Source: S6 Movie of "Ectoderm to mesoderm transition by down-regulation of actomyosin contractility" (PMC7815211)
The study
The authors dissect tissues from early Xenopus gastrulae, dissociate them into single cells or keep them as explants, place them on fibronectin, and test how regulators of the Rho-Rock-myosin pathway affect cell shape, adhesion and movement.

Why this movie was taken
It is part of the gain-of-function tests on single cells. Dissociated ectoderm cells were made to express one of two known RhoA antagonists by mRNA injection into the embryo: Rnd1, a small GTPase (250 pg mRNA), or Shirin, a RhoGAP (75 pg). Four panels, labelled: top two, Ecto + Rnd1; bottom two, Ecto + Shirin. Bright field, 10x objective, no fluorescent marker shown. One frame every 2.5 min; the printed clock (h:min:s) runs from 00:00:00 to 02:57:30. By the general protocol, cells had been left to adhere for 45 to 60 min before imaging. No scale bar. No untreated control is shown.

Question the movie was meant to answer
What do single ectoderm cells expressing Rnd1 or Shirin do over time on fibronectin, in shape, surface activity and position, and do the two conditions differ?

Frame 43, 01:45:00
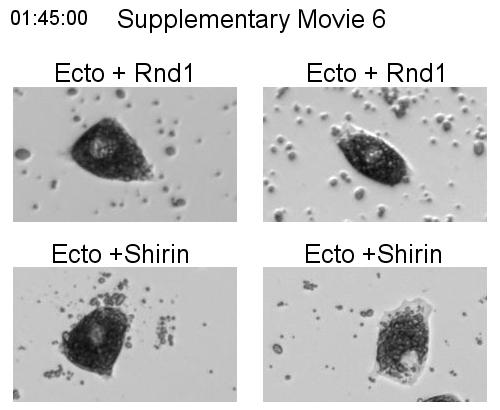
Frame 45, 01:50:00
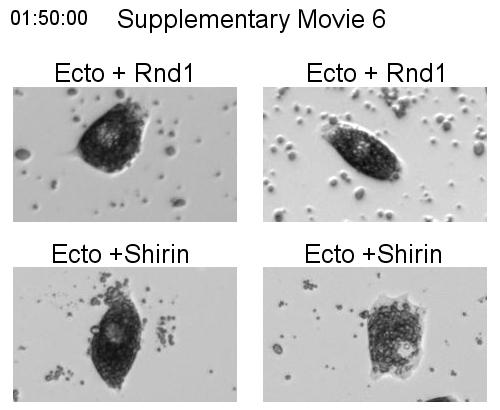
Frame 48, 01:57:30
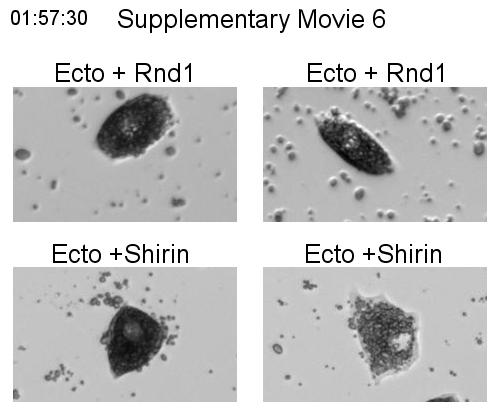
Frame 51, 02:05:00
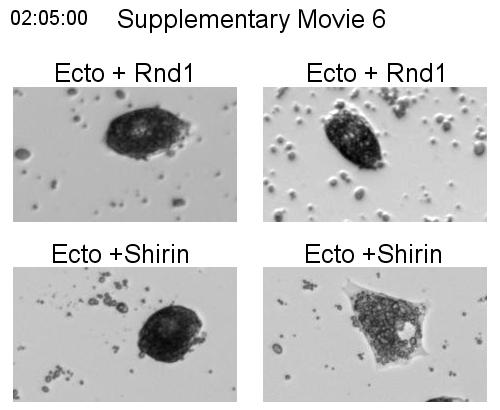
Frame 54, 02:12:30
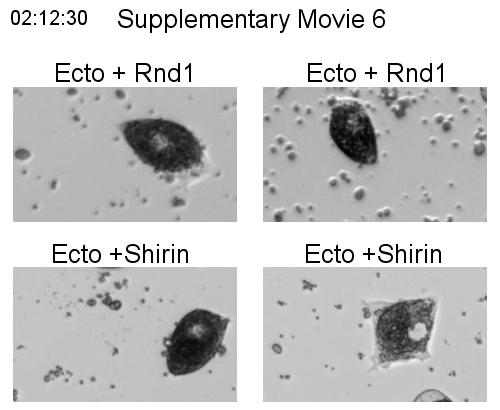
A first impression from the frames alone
Nearly straight travel at a roughly steady pace through very different cell shapes. Seen: about 95 min this cell is stretched between two opposite points. It gives up the point on its former leading side and moves back the other way. For about 55 min it keeps that heading while passing through broad-fronted, spindle (side-on), rounded, pointed and nearly circular shapes. By eye the nucleus covers about one cell diameter per 12-20 min, and is not slower when round than when spread. Nearby free granules stay put, so stage movement or bulk flow is unlikely. Inference: direction memory may sit in something more durable than the visible front or long axis, such as cortical flow, a persistent rear or a lasting Rac/Rho asymmetry. Ectoderm with lowered RhoA may need only small contacts to travel. The notes treated this as separate shape episodes and did not highlight the reversal or the sustained heading.

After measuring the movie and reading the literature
Shape-changing cell keeps one heading after reversing
After stalling and reversing, one frog ectoderm cell made to express a Rho antagonist crawled almost straight for about 40 minutes through several very different outlines, but its speed varied about three-fold and its right side kept advancing throughout, so the movie does not require a direction memory hidden from view.

One cell carries this finding: 1 of 2 Shirin cells and 1 of 4 cells in the movie. The tests that would settle its cause, many tracked cells per condition and reporters for actin, adhesion and Rho, cannot be run on these files.

The cell is ectoderm made to express Shirin, a RhoA antagonist. Untreated ectoderm cells in S5 stay put: 0 of 5 moved more than 0.4 of a diameter in 37.5 minutes. This one crawls up and left, stalls stretched between two points, gives up its former leading point and goes back to the right. That type of reversal is described in the paper for mesoderm.

The straight run is real. Over the 40 minutes in which the whole cell is visible, net displacement is 97-98% of path at three segmentation thresholds. Granules on the dish stay put and specks share no drift. Granules bound to the cell keep to its leading or trailing side, so it is not rolling.

Two parts of the first reading fail. The pace is not steady: it ranges from 4 to 13.7 px per frame, slowest as a sideways spindle, fastest when compact, and this link holds only in this episode. And the run is measurable for 40 minutes, not 55; later the panel edge clips the cell, and its rear stalls for two frames.

Is a hidden direction memory needed? No. In 16 of 16 steps new area appears on the right and almost none is lost there. Any steadily moving outline would do this, so it shows one continuing front side, not what keeps it. The front changes form but not side; the long axis misleads. I first thought the rear advanced in clearer pulses than the front, but the difference is not resolved. A lasting rear fits; cortical flow and Rac/Rho asymmetry are untested. Full speed when compact suits the idea that a large contact is not required, though contact itself is not seen.

The paper shows this cell in Fig 5H'. The figures I checked plot speed, not direction. By my approximate scale this cell exceeds most Shirin 75 pg cells, so it may be unusual. The other Shirin cell is not persistent (0.38). In S5, 3 of 26 tracks are near-straight, with clipping or curvature.

Nearest opened work outside the paper is mode-switching Dictyostelium. What remains new is one measured run. Whether lowered RhoA raises persistence is open.

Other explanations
Probabilities are judgement. (1) Direction memory in something more durable than the visible front (cortical flow, lasting Rac/Rho asymmetry), n = 1: about 12%. For: compact cell keeps heading. Against: an advancing right side was always present in frames 40-55; the front clump stayed forward for 20 min, which gives no sign of strong rearward surface flow (weak: it may be pushed or stuck below). Untested in bright field. A persistent rear, another of the first reader's options, is compatible with the best explanation.
(2) External cue off panel (neighbour, fibronectin gradient, granule track), n = 1: about 10%. For: the panel is a crop and the cell crosses granules. Against: heading is the same before, during and after the granule patch. Cannot be tested here.
(3) Passive flow, stage drift or rolling: about 1%. Against: fixed granules still, no common speck drift, bound granules do not circulate.
(4) Elastic recoil as sole cause of compact-phase displacement: about 2%. For: area falls 3024 to 2716 px over 48-52. Against: the front gains 45 px in those steps.
(5) Chance: resampling its own earlier turns gave 0 of 20,000 runs >=0.98, but those turns include stall jitter and the authors chose this cell for display, so only that crude null is excluded. Overlaps with the best explanation.

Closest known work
Nearest: PMC7815211 (source, opened, passages and figures): same cell displayed, same reversal type described for mesoderm. Left as new: only a measured straight run through changing shapes in that one displayed cell.
PMC9563996 (opened, passages): Dictyostelium fan-shaped cells, elongated perpendicular to motion, move persistently and switch spontaneously with an amoeboid mode; same perpendicular axis and shape switching, but persistence belongs to the fan mode.
PMC3086868 (opened, passages): keratocytes change area, aspect ratio and speed on crossing adhesion boundaries; low-adhesion round cells still migrate, but slower; cause and sign differ.
PMC4328143 (opened, passages): zebrafish stable-bleb cells, persistent by cortical flow, but invariant shape, high myosin, and no migration on 2D fibronectin without confinement.
PMC6799977, PMC8666840 (abstract openings only) and PMC13279283 (abstract opening only): mode switching; Rac/Rho front-back activation.
Seven searches did not surface the same finding in Shirin- or Rnd1-expressing Xenopus ectoderm; the one on ROCK inhibition and persistence returned nothing relevant, so absence is weakly supported.

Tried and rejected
Drift, bulk flow and rolling: rejected. Lower-left granule template: unreliable (shifts to 11 px), not used. General speed-shape rule: rejected; rho -0.13 (p 0.42) over frames 12-55 of the same cell, +0.75 in its leftward run (7 steps), 0 to 0.1 in the Rnd1 runs. Speed against change of area or aspect ratio: none. Steadier front than rear: bootstrap interval includes zero at 3 of 3 thresholds, withdrawn. Repeat in the second Shirin cell: against (0.38). Brightest-spot nucleus tracking agreed with the centroid in x within several px, crude. Centroid steps after frame 55: discarded, clipped.

